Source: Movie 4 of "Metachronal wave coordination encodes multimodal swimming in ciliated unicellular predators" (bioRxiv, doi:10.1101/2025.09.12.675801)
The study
The authors use high-speed imaging of freely swimming Didinium nasutum, a nearly spherical predatory ciliate with two circumferential ciliary bands (anterior and medial), plus a hydrodynamic model, to ask how ciliary beating is organised in different swimming states.

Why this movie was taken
During forward swimming only part of each band is visible. Cells also spin in place with the anterior end against the coverslip, so each band lies roughly in one plane and its full circumference can be followed. Here the medial band of one such untreated cell is in view, seen from the posterior end. Single panel, label-free DIC, 20x objective, 1000 frames per second; clock printed from 0 to 373 ms. Scale bar 20 µm. The caption does not mention registration, so the cell's own rotation is probably not removed. Greyscale shows optical contrast only; there are no fluorescent markers.

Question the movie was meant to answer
How do cilia around the medial band move relative to one another over time, and how does any pattern relate to the movement of the cell body?

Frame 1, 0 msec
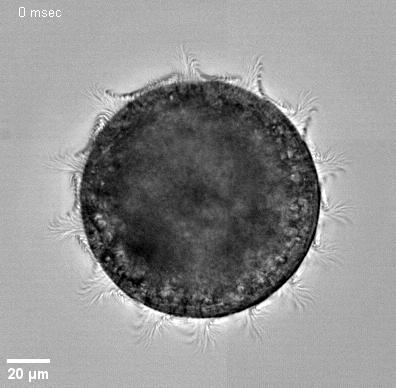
Didinium swims with two girdles of cilia around an otherwise almost bare, barrel-shaped cell, and here the medial girdle is seen end-on from the posterior, with the cell about 110 µm across. In ciliates generally, each cilium is a dynein-driven axoneme anchored to a cortical basal body, and it alternates an extended power stroke with a recovery stroke bent close to the surface. Neighbours can be coupled through the surrounding fluid and possibly through the cortex, so a small, steady phase lag between them produces a metachronal wave. With the anterior end against the coverslip, the cell spins in place and the whole ring can be followed at once.

The girdle is already phase-ordered. Cilia stand out as roughly 14 splayed tufts spaced around the entire circumference, about 25 µm apart, while those between them lie low along the cortex, most clearly in the dark, bent bundles on one side. This suggests many wavelengths around one closed ring, with tufts marking cilia in similar phases. A still frame cannot show whether the tufts travel, in which direction, or whether they are fixed groups of cilia carried by the cell. Granules beneath the cortex should serve as landmarks for separating wave travel from body rotation.

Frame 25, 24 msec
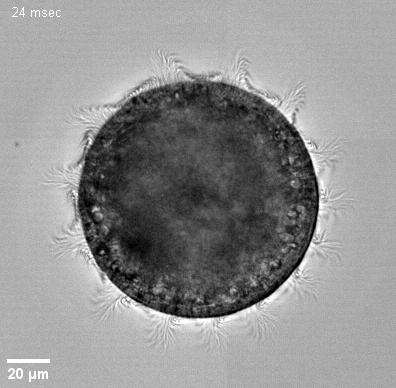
The medial girdle is carrying a true metachronal wave. Over 24 ms each tuft travels clockwise in this posterior view, covering about 20° (roughly 19 µm along the cortex) and reaching nearly the position its neighbour held. The cell also turns clockwise, but its subcortical granules shift only about 4°. This answers the earlier question: the tufts are not fixed groups of cilia carried by the cell, because the crests pass from one set of basal bodies to the next. Where bent bundles lay along the cortex, cilia now stand erect.

The 14 crests persist and advance all around the ring, so neighbours keep a steady phase lag. The advance is about 0.75 wavelength past a fixed point, but subtracting the cell's own turning leaves about 0.6 of a beat, near 25 Hz, and a wave speed of roughly 0.6 mm/s relative to the cortex.

The movie's legend places the power stroke toward the viewer, from anterior to posterior. The wave then runs across the stroke, with the stroke to the right of the wave, the geometry called dexioplectic (terms in PMC8187229). A purely posterior stroke would not spin the cell, so the stroke is probably somewhat oblique. The anterior band could also contribute torque, and individual strokes are not resolved here.

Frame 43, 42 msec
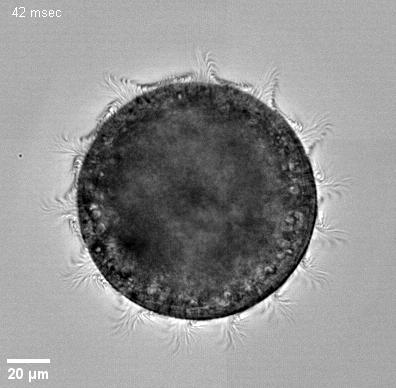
The medial girdle keeps its metachronal wave running steadily. Each of the 14 crests advances clockwise by about 15° in 18 ms, close to the earlier rate, and none is lost or added, so phase order holds around the closed ring. Subcortical granules turn the same way by only about 2.5°, so wave and body rotation share a direction. Relative to the cortex, the wave runs at about 0.65 mm/s and the cilia beat near 26 Hz.

Half a cycle is thus about 19 ms, and cilia that stood erect as a crest now lie folded along the surface, probably in recovery, as the next crest approaches.

Crest spacing is uneven, about 20° in places and nearly 40° at the widest gap, which travels with its bounding crests over this interval. Cilia apparently need not keep an identical phase lag, only a whole number of cycles around the ring. Slight tilt could exaggerate the unevenness.

A suspended particle about 30 µm off the cortex drifts counterclockwise and inward at roughly 0.3 mm/s and comes into focus, so nearby fluid probably moves partly along the viewing axis, as a posteriorly directed stroke would drive it.

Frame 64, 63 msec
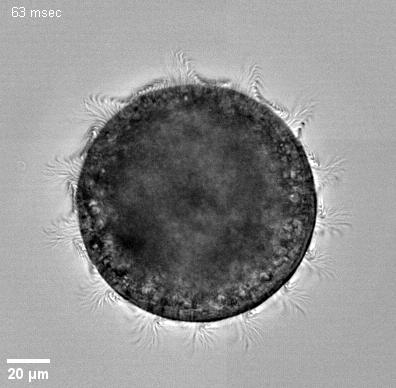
The medial girdle appears to set a shared beat frequency more strictly than a shared wavelength. All 14 crests move on clockwise without merging or splitting, but they advance by only about 13° in 21 ms where they are closely packed and by up to about 28° where they are far apart. Each covers roughly 0.6–0.7 of its local spacing, as expected if the cilia beat at one rate while the phase lag between neighbours varies around the ring.

The widest gap, carried with its crests in the last interval, has now been handed back to the pair behind: as one crest pair leaves the flank where folded bundles are clearest, the next spreads apart there. The gap is thus a stretch of long phase lag through which successive crests pass. That points to a local difference in coupling or cortex, or to tilt of the band; whether the stretch follows the cell's slow rotation would help decide.

Subcortical granules turn about 3° clockwise, so the spin is steady. Subtracting it leaves a beat near 26 Hz and a wave speed of 0.6–0.7 mm/s.

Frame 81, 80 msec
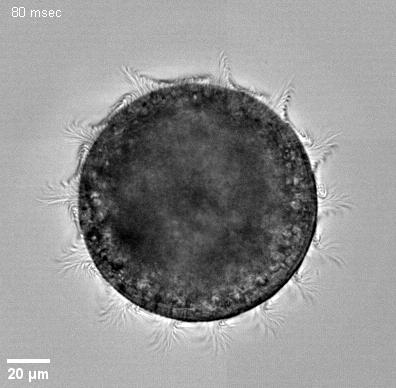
The medial girdle keeps its 14-crest wave intact, and one site shows the beat directly: cilia standing erect as a crest beside the widest gap lie folded along the cortex 17 ms later, while that crest has passed to cilia farther clockwise. This fits a half-cycle near 20 ms. The folded bundles lie just ahead of the advancing crests, so a crest probably marks cilia coming out of recovery and starting the power stroke.

Crests advance about 15° and subcortical granules about 4° the same way in 17 ms. The cell is therefore turning faster than before, near 250°/s against about 160°/s, yet relative to the cortex the beat stays near 25 Hz and the wave near 0.6 mm/s. Beat frequency alone does not set the spin rate.

Crests advance between 12° and 20°, still slowest where crowded. The crowded flank lies roughly opposite the wide gap. Simple tilt of a ring would compress spacing on two opposite sides, so a real difference in phase lag now looks likelier.

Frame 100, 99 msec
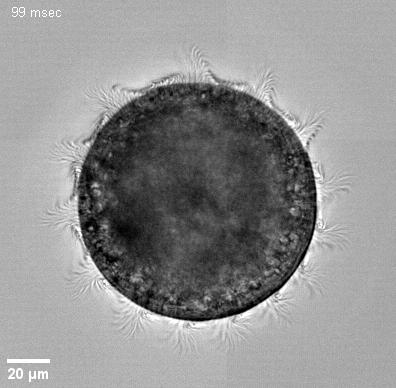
The medial girdle has now shown both halves of its beat at one place. Beside the widest gap, cilia that lay folded at 80 ms stand erect as a crest at 99 ms, while the previous crest site just counterclockwise has folded down. A half-cycle near 19–20 ms supports a beat of about 25 Hz. It also supports the idea that folded cilia ahead of each crest are finishing recovery.

All 14 crests persist, advancing about 17° on average. The crest crossing the gap covers about 26° and crowded ones only about 14°. The widest gap has passed to the next crest pair. Compared with the similar hand-over at 63 ms, it reopens about 6° farther clockwise, while the granules have turned about 9° since then: a first hint that the long-spaced stretch moves with the cortex.

Subcortical granules on several sides turn 4–5° clockwise, leaving a wave speed near 0.6 mm/s. The cell thus turns only about 9° per beat, perhaps limited by drag at the coverslip.

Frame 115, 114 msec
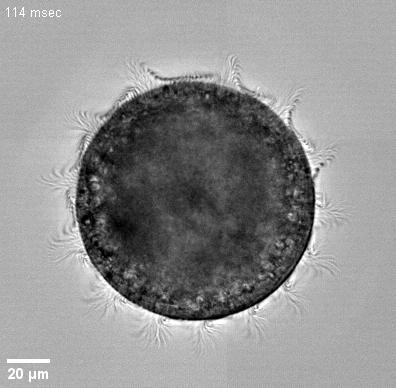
The medial girdle holds phase lock, with cilia taking up the stroke in smooth succession and no jumps in the wave. The crests creep forward about 1° per millisecond, far less than half a wavelength at each step, so the clockwise direction is real and not a sampling artefact. All 14 persist, advancing about 13° on average in 15 ms, while subcortical granules turn 3–3.5° the same way. Relative to the cortex, this gives a beat near 25 Hz and about 0.6 mm/s, unchanged from before.

The crests bounding the widest gap advance about 16°, those in the crowded region only 10–11°, which again fits a common frequency with uneven phase lag. Behind the widest gap, cilia lie as a long folded sheet whose near end has lifted and joined the trailing crest. This is the recovery-to-extension transition spreading along the row, and it supports my reading of the crests.

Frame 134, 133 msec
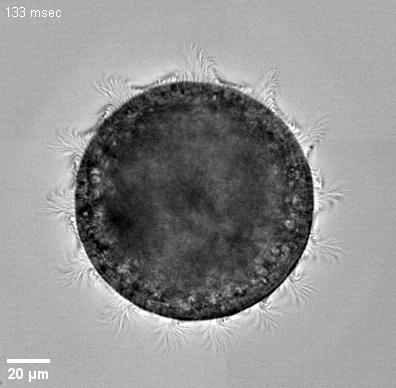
The girdle keeps all 14 crests and passes the stroke steadily from row to row. Over 19 ms the crests advance about 17° clockwise on average, and subcortical granules turn about 4°. This leaves about half a beat, again near 25 Hz and 0.6 mm/s relative to the cortex.

The crest crossing the widest gap moves about 25°, crowded ones about 13°. As it goes, the folded sheet ahead lifts progressively from its near end. The cilia that formed this crest at 114 ms now lie in a new folded sheet behind it, about half a cycle later.

Erect cilia are fanned apart, whereas folded ones are packed into dense bundles. On the trailing side of a crest, extended cilia grow faint before low bundles appear there. That is what a power stroke toward the viewer would do as it carries cilia out of the focal plane, so the movement seen within the ring is probably mostly recovery. This fits a stroke across the wave and gives no support to one directed straight against it.

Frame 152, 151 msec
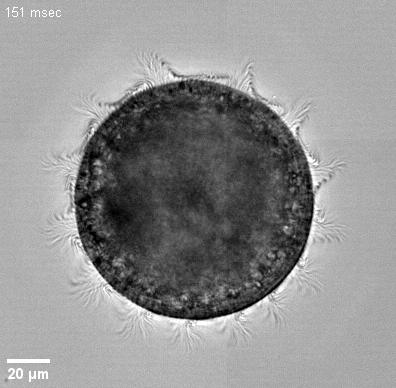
The medial girdle's recovering cilia show how the next crest forms. In the widest gap, a folded bundle just ahead of a crest lifts its counterclockwise end off the cortex over about 10 ms and joins the crest. That end appears to be the cilia's free tips, with bases farther clockwise, so cilia probably leave recovery with their tips trailing the wave. This gives the posture late in recovery, not the direction of the power stroke, which the movie's legend places toward the viewer. Successive rows rising in turn could draw a similar outline, and single cilia remain too crowded to separate the two.

All 14 crests persist, advancing 12–20° in 18 ms, while subcortical granules turn about 4° the same way. This leaves a beat near 26 Hz. At this rate the cell would need about 40 beats per turn.

The widest gap, near 40°, moved with its crest pair this time: crests carry the gap part of a cycle, then the next pair opens it again behind. Allowing for those jumps, the long-spaced stretch as a whole has shifted about 30° clockwise since the start, as far as the granules have turned.

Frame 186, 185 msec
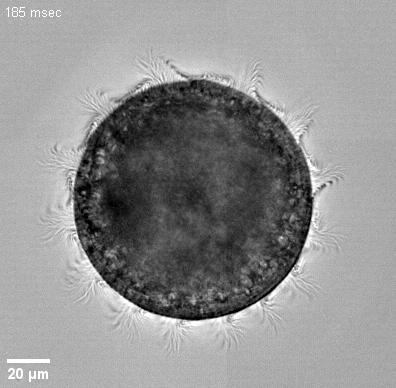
The medial girdle almost exactly repeats its wave pattern, the strongest evidence yet that its cilia share one beat frequency. In 34 ms each of the 14 crests moves clockwise slightly beyond its neighbour's former position. This takes about 42° for the crest crossing the widest gap but only 22–25° for crowded ones, so phase lag per unit length varies about twofold while timing stays common.

This repeat is not a full ciliary beat. Subcortical granules turn 6–7° in the same direction, carrying the basal bodies along with the wave. Subtracting this leaves about 0.87 of a beat, or roughly 25 Hz and 0.6 mm/s relative to the cortex, although crests pass a fixed point at about 33 Hz.

The gap narrows midway, then reopens between the next crest pair. It therefore belongs to a site rather than to particular crests, and that site is probably on the cell: since the start the long-spaced stretch has moved about 37° clockwise, matching the cell's own turning. A cortical difference fits this, although a tilt carried round with the body would too.

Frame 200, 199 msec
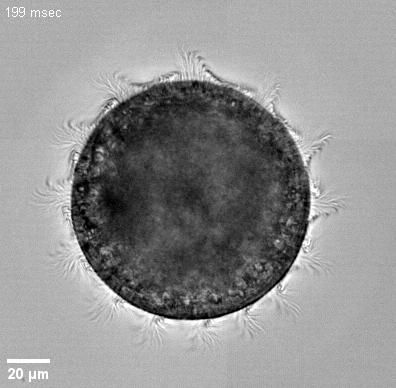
The medial girdle keeps passing its stroke clockwise at an unchanged pace, with all 14 crests intact. In 14 ms they advance about 11° on average, roughly 9° where crowded and 15° for the crest behind the widest gap, while subcortical granules turn about 2°. This again leaves about a third of a beat, near 25 Hz and 0.6 mm/s relative to the cortex.

Cilia that stood as the crest behind the widest gap already lie folded at the same place. The sweep from erect to folded therefore takes well under 14 ms, and a site stands erect for only about a third of each beat, which would allow the power stroke to be shorter than recovery, as is common in ciliates.

As those cilia fold, the gap ahead shrinks to about 36° and the one behind widens to about 33°, so the hand-over has begun. Dark strands on the leading side of several crests have tips apparently lying counterclockwise of their bases, so the late-recovery posture seen in the widest gap recurs elsewhere. It does not by itself show stroke direction.

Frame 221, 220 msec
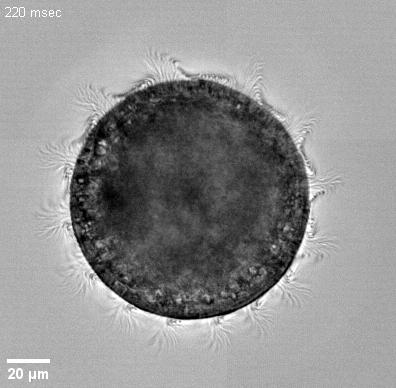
The medial girdle completes about half a beat with its 14-crest wave intact, so cilia at the same site again exchange extended and folded states. The crests advance about 17–18° clockwise in 21 ms and subcortical granules about 4° the same way, leaving roughly 25 Hz and 0.6 mm/s relative to the cortex.

The widest gap completes its hand-over. As the crest ahead crosses about 28° and crowded crests only 13–14°, the old gap closes to near 30° and the one behind it reopens to about 41°. That supports a persistent local stretch of long phase lag.

On the neighbouring flank, hooked cilia behind one crest become a low strand with tips apparently pointing counterclockwise, then begin to merge with the next crest. The order, from crest to low strand to next crest, is what recovery followed by renewed extension would give. These are the parts of the beat that stay close to the imaged plane; with a power stroke toward the viewer, the stroke itself is largely hidden in this view.

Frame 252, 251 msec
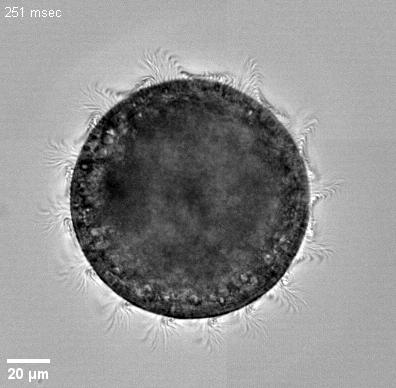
The medial girdle nearly repeats its pattern, and this offers a test of whether the wide gap belongs to the cortex. In 31 ms each of the 14 crests takes over its neighbour's former place, slightly overshooting along much of the ring but falling 2–3° short across the gap. Within the gap, cilia fold, stand as a passing crest about halfway through, and a folded sheet lies there again.

Subcortical granules turn about 7° clockwise, leaving 0.75–0.8 of a beat, near 25 Hz.

The widest gap (now about 37°) reopens with its centre within 2° of its earlier position, but that is a poor measure, because the gap can only sit between two crests. It has narrowed from about 41°, while the space ahead of it has widened from 29° to 31°, so the long spacing has shifted clockwise. Since 63 ms the granules have turned about 40°, and the long-spaced stretch has moved about as far. That favours a cause carried by the cell, such as a cortical difference, over one fixed in the surroundings.

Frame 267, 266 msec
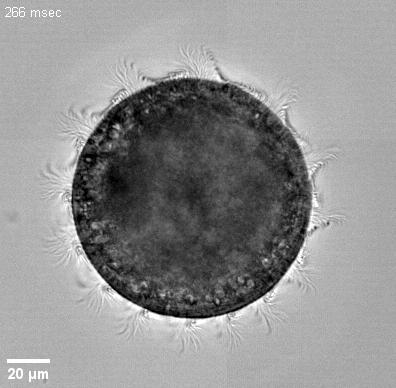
The medial girdle advances about half a wavelength past a fixed point, so crests now stand close to where low-lying cilia separated them. All 14 persist, moving about 13–14° clockwise on average in 15 ms (roughly 11° where crowded, 18° for the crest leading the widest gap). Subcortical granules turn about 3.5° the same way, leaving about 0.4 of a beat, again near 26 Hz and 0.65 mm/s relative to the cortex.

The widest gap, still about 40°, travels with its crest pair, as expected partway through a hand-over. Ahead of its trailing crest, the folded edge gives way to a steep, nearly straight strand with tips apparently counterclockwise of the bases, and a similar strand leads a crest on another flank. These cilia have probably nearly finished extending, but this posture alone does not identify the power stroke.

Projection of a tilted ring should crowd two opposite flanks, whereas only one flank is crowded here, opposite the wide gap. A real difference in phase lag around the girdle therefore fits better than tilt alone.

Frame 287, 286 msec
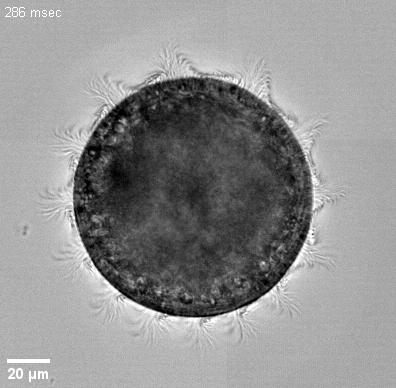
The medial girdle completes another half-beat and exchanges states around the widest gap. Cilia that formed the crest behind the gap now lie in a folded sheet, while folded cilia ahead of it have risen into a crest. All 14 crests persist, advancing about 16–17° clockwise in 20 ms. Granules on opposite sides of the cell turn 3–4° the same way, leaving about half a cycle, or 25 Hz and 0.6 mm/s relative to the cortex.

The steep strand leading the gap crest moves with the wave. Its base advances about 20°, far beyond cortical turning, so successive cilia must adopt that posture in turn rather than one bundle being carried along.

The gap crest again moves fastest, about 25° against 12–13° where crests are crowded. The space ahead closes to near 32° as the next opens to 37°, repeating the hand-over.

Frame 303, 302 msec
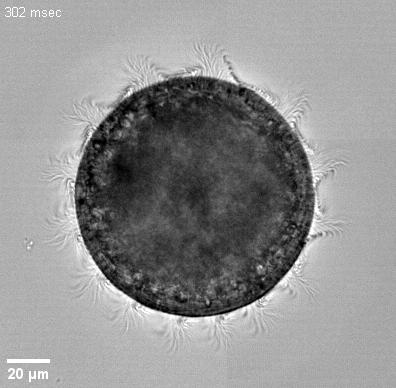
The medial girdle now shows that one leading-edge posture recurs at several crests, as expected if cilia around the ring follow the same stroke cycle. Ahead of the crest trailing the widest gap, and ahead of two crests on the next flank, cilia form a sharp, steep strand with tips apparently counterclockwise of their bases. In the gap, the strand rises from a folded sheet and its base advances about 19°, supporting relay between successive cilia. *Didinium* girdles are built from short ciliary rows called pectinelles, so each dark strand is probably one or a few rows seen edge-on, beating nearly together.

All 14 crests persist, advancing about 14° clockwise in 16 ms. Granules turn 3–4° after allowing for slight cell drift, leaving about 0.4 of a beat, again near 25 Hz. The gap widens from 37° to about 40° because its leading crest moves 19° and its trailing crest about 17°.

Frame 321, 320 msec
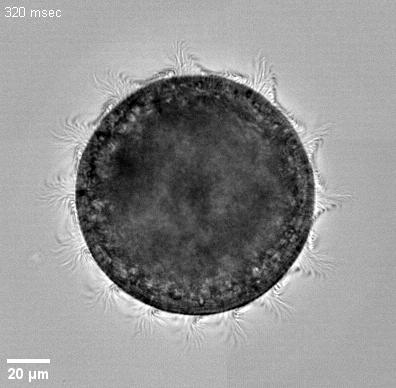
The girdle is probably driving nearby fluid partly counterclockwise, as expected if something in its beat pushes sideways to spin the cell clockwise. A small suspended particle just beyond the cilia moves about 7 µm in 18 ms (near 0.4 mm/s), mainly counterclockwise. Passive drag from the turning cell would carry it clockwise. It also blurs as it leaves focus, so it is moving along the viewing axis too, as the legend's anterior-to-posterior power stroke would drive it. The flow thus suggests a mainly posterior stroke with a counterclockwise component, giving both thrust and spin, although particles are few, the flow is three-dimensional and the anterior band may contribute.

All 14 crests persist, advancing about 15° clockwise on average, and subcortical granules turn 3–4° the same way. That is about 0.45 of a beat, again near 25 Hz and 0.6 mm/s relative to the cortex. Cilia that formed the crest behind the widest gap now lie in a long folded sheet. That crest has advanced about 21°, against 12–14° where crowded, leaving spaces near 34° on both sides: the hand-over midway.

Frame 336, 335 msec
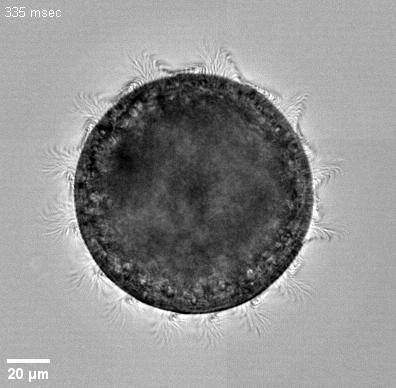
The medial girdle completes another hand-over of its widest phase-lag stretch, and the cell has now turned far enough to show more firmly that this stretch is carried with the cell. The crest leading the opening gap moves clockwise about 20° in 15 ms, while the one behind moves 16°. The gap therefore reopens to near 39° as the space ahead closes to about 30°. At the similar hand-over at 63 ms the gap lay about 55° farther counterclockwise, and the granules have turned 57–58° since then. A cause fixed in the surroundings would have left it in place; a cortical difference, or a tilt turning with the body, would carry it.

All 14 crests persist, advancing about 13° on average (9–11° where crowded), and granules turn about 3° the same way. That leaves about 0.4 of a beat, near 25 Hz. Where the crest trailing the gap stood, cilia now lie folded.

The suspended particle drifts only about 2 µm more, still counterclockwise, before fading. Its direction supports a counterclockwise component of flow, but 0.4 mm/s should not be taken as a steady flow speed.

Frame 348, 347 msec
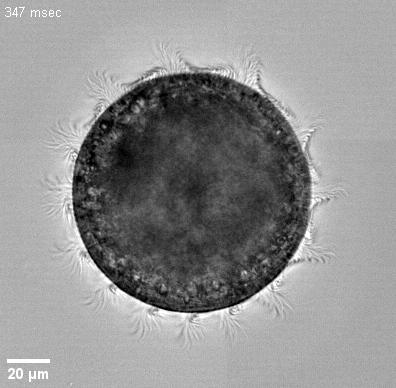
The medial girdle passes its stroke on at an unchanged pace. All 14 crests advance about 10° clockwise in 12 ms, and subcortical granules on three sides turn 2.5–3° the same way. That is about 0.3 of a beat relative to the cortex, again near 25 Hz and 0.6 mm/s.

The widest gap, now about 36°, is in the carried part of its cycle: both bounding crests move 13–15°, against 8–9° where crowded. The space behind it is already widening, from about 31° to 35°, so the next hand-over has probably begun.

On the flank clockwise of the gap, cilia leading two crests form sharp, nearly straight strands with tips apparently counterclockwise of their bases. One strand's base advances about 14°, again a relay between rows. Such cilia are probably finishing recovery before the next posteriorly directed stroke. Any counterclockwise component of that stroke still rests on the spin and the drifting particles.

The cell also drifts about 1 µm sideways, so its anterior end is probably not firmly anchored.

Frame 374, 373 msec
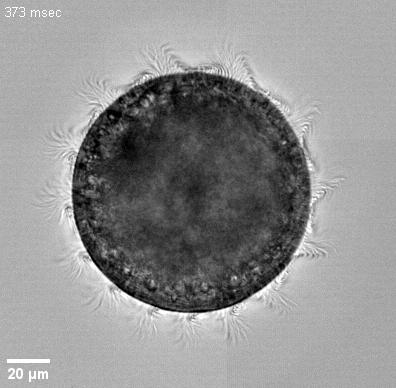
The medial girdle nearly repeats its pattern once more, so its cilia have kept one shared rhythm to the end of the record. In 26 ms all 14 crests move clockwise, about 23° on average, stopping a few degrees short of their neighbours' former places along much of the ring. Granules on three sides turn 6–7° the same way, leaving about 0.65 of a beat, again near 25 Hz and 0.6 mm/s relative to the cortex.

At the widest gap, folded cilia give way to a standing crest halfway through, then to folded cilia again. The crest leading the new gap has covered about 31°, against 18–20° where crowded, and the gap reopens to about 38°. Since 63 ms the gap has moved about 63° clockwise and the granules about 67°, so the long-spaced stretch has stayed with the same part of the cell. A cortical difference is likely, though a tilt turning with the body is not excluded.

Over the whole movie, the girdle makes roughly nine and a half beats while the cell turns about a fifth of a revolution with the wave. A counterclockwise component of the power stroke remains an inference.

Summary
*Didinium*'s medial girdle works as a closed ring of phase-shifted oscillators. Each cilium alternates between extended and folded states, and successive rows take up the stroke in order. From 0 to 373 ms, 14 erect crests run clockwise (seen from the posterior), and none is seen to merge or split. Half-cycles near 20 ms (63–99 ms) show cilia at one site exchanging states, with each site extended for only about a third of a beat. Relative to the cortex, the beat is 25.4 Hz and the wave about 0.6 mm/s, giving roughly nine and a half beats. The cell turns the same way by about 77°, at 150–160°/s at first and mostly 170–230°/s later, while the beat frequency stays constant.

Crest spacing varies about twofold, from 19° to nearly 40°, while timing stays common. The long-spaced region shifts clockwise by about 70° over the movie, matching the cell's own turning. The widest single gap carries on with its crests and then jumps back to the next pair, which hides this drift over short intervals. The movie's legend places the power stroke toward the viewer, so the wave runs across the stroke; any sideways component is inferred, not seen.

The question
The movie clearly answers how the cilia are ordered. They form a metachronal wave of 14 wavelengths around the ring, with a shared frequency and uneven phase lag. The 0, 24 and 42 ms frames show crests outrunning subcortical granules. The 99–114 ms interval confirms the direction, and 185 and 251 ms show near-repeats of the pattern.

It also clearly shows that wave and body turn the same way, with crests moving about four times faster than the cell (0, 99, 199, 286 and 373 ms). With power strokes from anterior to posterior, a clockwise wave in this view is dexioplectic (stroke to the right of the wave; terms in PMC8187229). It answers only partly how the beat drives the spin. Two particles drifting counterclockwise and through focus (0–63 and 266–335 ms) fit a mainly posterior stroke with a counterclockwise component, but single power strokes are unresolved. In a companion movie of the same cell, no steady wave stands out in the anterior band, which its legend describes as beating but uncoordinated; it may still add torque.

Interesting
1. The long-wavelength region turns with the cell. Row spacing, cortical coupling or ciliary length may differ around the girdle, although a tilt or contact carried with the body could mimic this. I am sure of the co-rotation but unsure of its cause. Following several full turns at different focal depths, then staining basal bodies in the same cell, would test it.

2. The ring holds 14 waves without visible phase slips despite uneven spacing. A closed ring requires a whole number of waves, so changing it probably requires a phase slip. I am sure of the count here, but not of its generality. Comparing cells of different size, raising viscosity, or ablating a short arc and looking for slips would test it.

3. The spin rate rises by roughly half between the first 60 ms and about 80–150 ms, while the beat frequency and number of waves do not change. Drag at the coverslip, a varying stroke angle or the uncoordinated anterior band could modulate torque. I am fairly sure of the change but not of its cause. Tracer beads and side views of single rows, at different heights above the coverslip, would show stroke angle and flow.

